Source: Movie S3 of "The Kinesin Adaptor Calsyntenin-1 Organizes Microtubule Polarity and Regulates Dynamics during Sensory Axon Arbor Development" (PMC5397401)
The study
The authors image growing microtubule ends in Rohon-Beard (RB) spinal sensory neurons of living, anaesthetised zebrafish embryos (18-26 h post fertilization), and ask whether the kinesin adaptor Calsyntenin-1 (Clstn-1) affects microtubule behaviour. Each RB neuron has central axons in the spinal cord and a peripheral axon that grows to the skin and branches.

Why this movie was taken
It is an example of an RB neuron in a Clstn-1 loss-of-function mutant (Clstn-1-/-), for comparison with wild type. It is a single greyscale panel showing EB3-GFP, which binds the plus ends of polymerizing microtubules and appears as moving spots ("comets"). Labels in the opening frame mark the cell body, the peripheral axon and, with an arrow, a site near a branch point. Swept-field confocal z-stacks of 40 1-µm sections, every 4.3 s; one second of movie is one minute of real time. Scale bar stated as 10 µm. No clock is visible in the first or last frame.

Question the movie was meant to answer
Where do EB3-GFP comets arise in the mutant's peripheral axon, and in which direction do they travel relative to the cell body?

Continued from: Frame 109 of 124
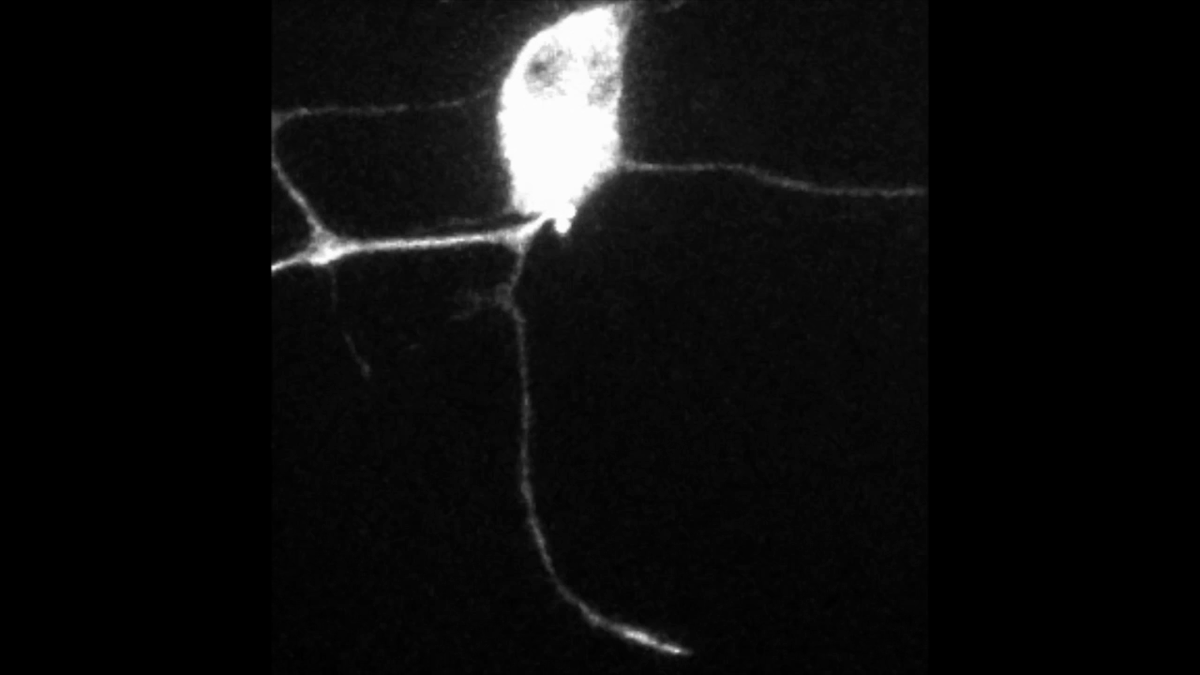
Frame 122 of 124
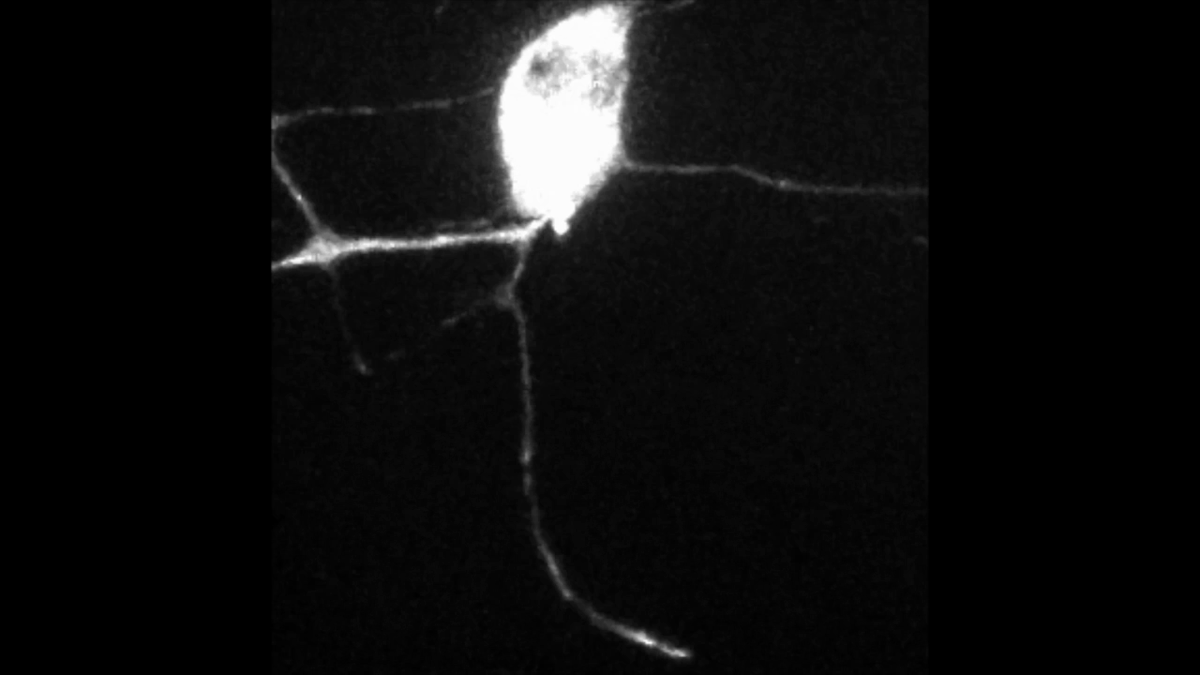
The peripheral axon renews its population of growing microtubules, and the new ends run away from the soma. A discrete EB3-GFP spot emerges midway down the shaft and moves steadily toward the tip late in the interval, at about 0.15 µm per second if the magnification matches the companion movies, while a short segment nearer the bend creeps the same way. At the axon's base, brightening spreads from the thick process into the neck toward the branch point, probably plus ends entering the axon from the soma side, the opposite direction to the earlier retrograde comet in the same stretch. The neck therefore carries growth in both directions at different times. The axon tip barely advances and its swelling stays bright, so polymerization continues without outgrowth over these 26 s.

The side branch loses its broad, forked base and draws out into a thin, straighter thread, with the speck shifting outward along its line. This strengthens the idea of one extending process, perhaps trading ragged protrusions for a single direction, though its weak signal gives no proof that microtubules have entered.

No further comet can be followed from the branch point toward the soma, and brief or dim ones could be missed.

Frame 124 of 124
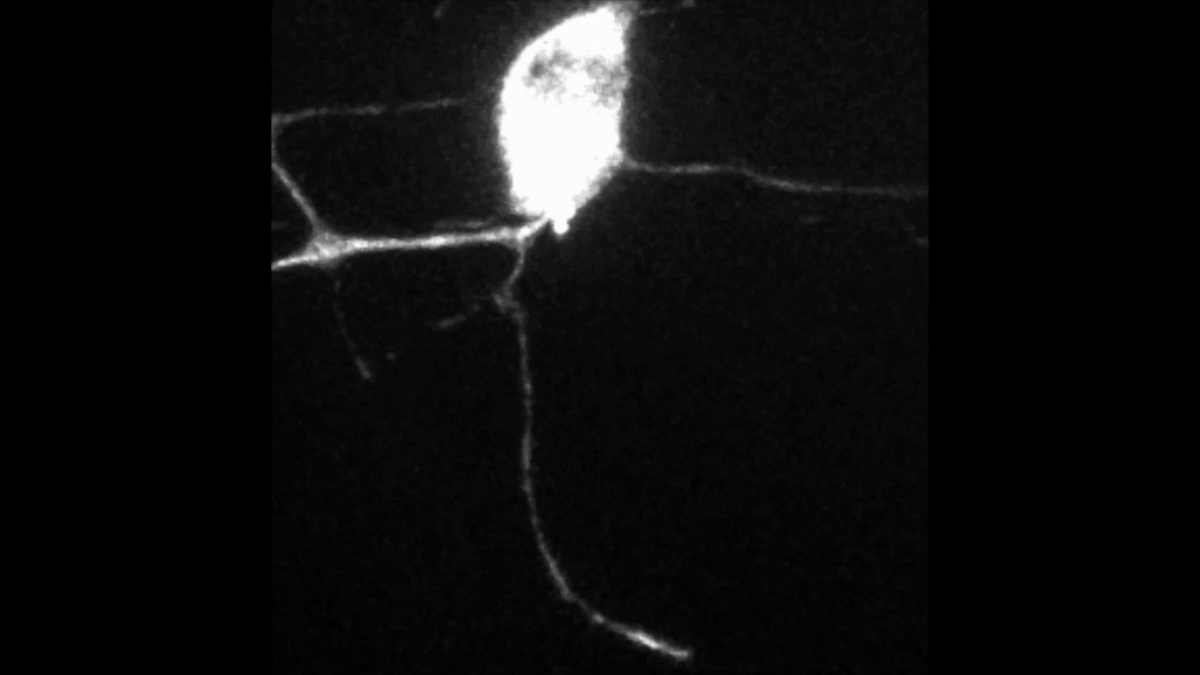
The neuron barely changes over this last time point, about 4 s, in which a typical comet would move only about half a micrometre. The peripheral axon tip holds its position with its EB3-rich swelling behind it. The mid-shaft spot loses contrast, and a new spot stands out just past the bend. That is too far away for the same comet to have travelled, so plus ends are probably turning over at separate sites.

The side branch breaks into a segment and an isolated speck beside a ragged base, so its connection remains uncertain. The end of the thin process near the soma withdraws or leaves focus, while a bright segment within it still shifts toward the soma.

Across the movie, most comets in this mutant's peripheral axon run outward, so plus-end-out microtubules persist without Clstn-1. One clear comet did the reverse, arising at the branch point near the axon's base and running to the thick process. At least one microtubule there was therefore plus-end-in, and it lay where a branch was trying to form. One such event in one neuron cannot show how often this happens, or what the mutation changes.

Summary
This Rohon-Beard neuron extends its peripheral axon by combining probing tips with microtubule polymerization behind them; EB3-GFP marks the growing plus ends. Frames 1-31 are a held title. From frame 32 each recorded image is shown about twice, giving 45 time points over about 3.2 min, which fits one second of movie per minute. Outward comets run along the peripheral shaft from the first images on. By 0.6 min (frame 48), the side branch near the axon base had lengthened and the distal bend had put out a protrusion, reabsorbed by 0.9 min (frame 58). From about 0.9 to 1.8 min (frames 58-82), a comet appeared at the branch point near the axon base, lingered, then ran toward the soma as far as the thick process. In the same period EB3-GFP began to push past the thick process's far junction into one limb. From about 1.8 to 2.3 min (frames 84-99), the EB3-rich swelling moved forward into a fine process at the tip, and further outward comets followed until the end. The axon tip made a small net advance, while the side branch extended, forked and thinned without visibly stabilizing.

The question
The movie answers it for this neuron. Most comets in the peripheral axon arose or became visible along the shaft and ran away from the cell body, at roughly 0.1-0.15 µm per second if the magnification matches the companion movies, so most growing microtubules are plus-end-out. One clear comet was retrograde: it appeared at the branch point (frame 58), crossed to its soma side (69-71), and reached the base of the axon by frames 79-82, at a similar speed. This matches the authors' arrow and shows a plus-end-in microtubule at the branch point. In Rohon-Beard axons generally, most comets are anterograde (PMC9596160), and the wild-type companion movie also shows mainly outward comets with at least one retrograde run. A single event therefore cannot show that the mutant differs in frequency or place of origin; that needs counts over many neurons.

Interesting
First, the retrograde comet starts where the unstable side branch meets the shaft. An inverted microtubule there might come from local nucleation, severing or a poorly sorted fragment, and might help explain why the branch fails to stabilize. The run is clear, the cause and consequence are guesses. Labelling minus ends (for example CAMSAP) or gamma-tubulin with EB3, and comparing branch points with unbranched shaft in mutants and siblings, would test this.

Second, the thin process beside the soma seems to continue from the limb of the far junction and double back. Comets run out along that limb, and EB3 segments then move toward the soma yet probably toward that process's own tip. Direction relative to the soma could then misstate polarity. I am moderately sure; the turn lies at the edge of the field, and a membrane label with three-dimensional tracing would settle it.

Third, the side branch cycles between forked and thread-like forms, with a speck beyond it that may lie on an unresolved extension (frames 60-124), while the axon tip's swelling moves into a pre-existing process (84-99). The branch may lack stable microtubule support that the tip has. I am confident of the cycling but not the connection. Membrane and tubulin labels, with faster imaging and wild-type siblings, would test both.

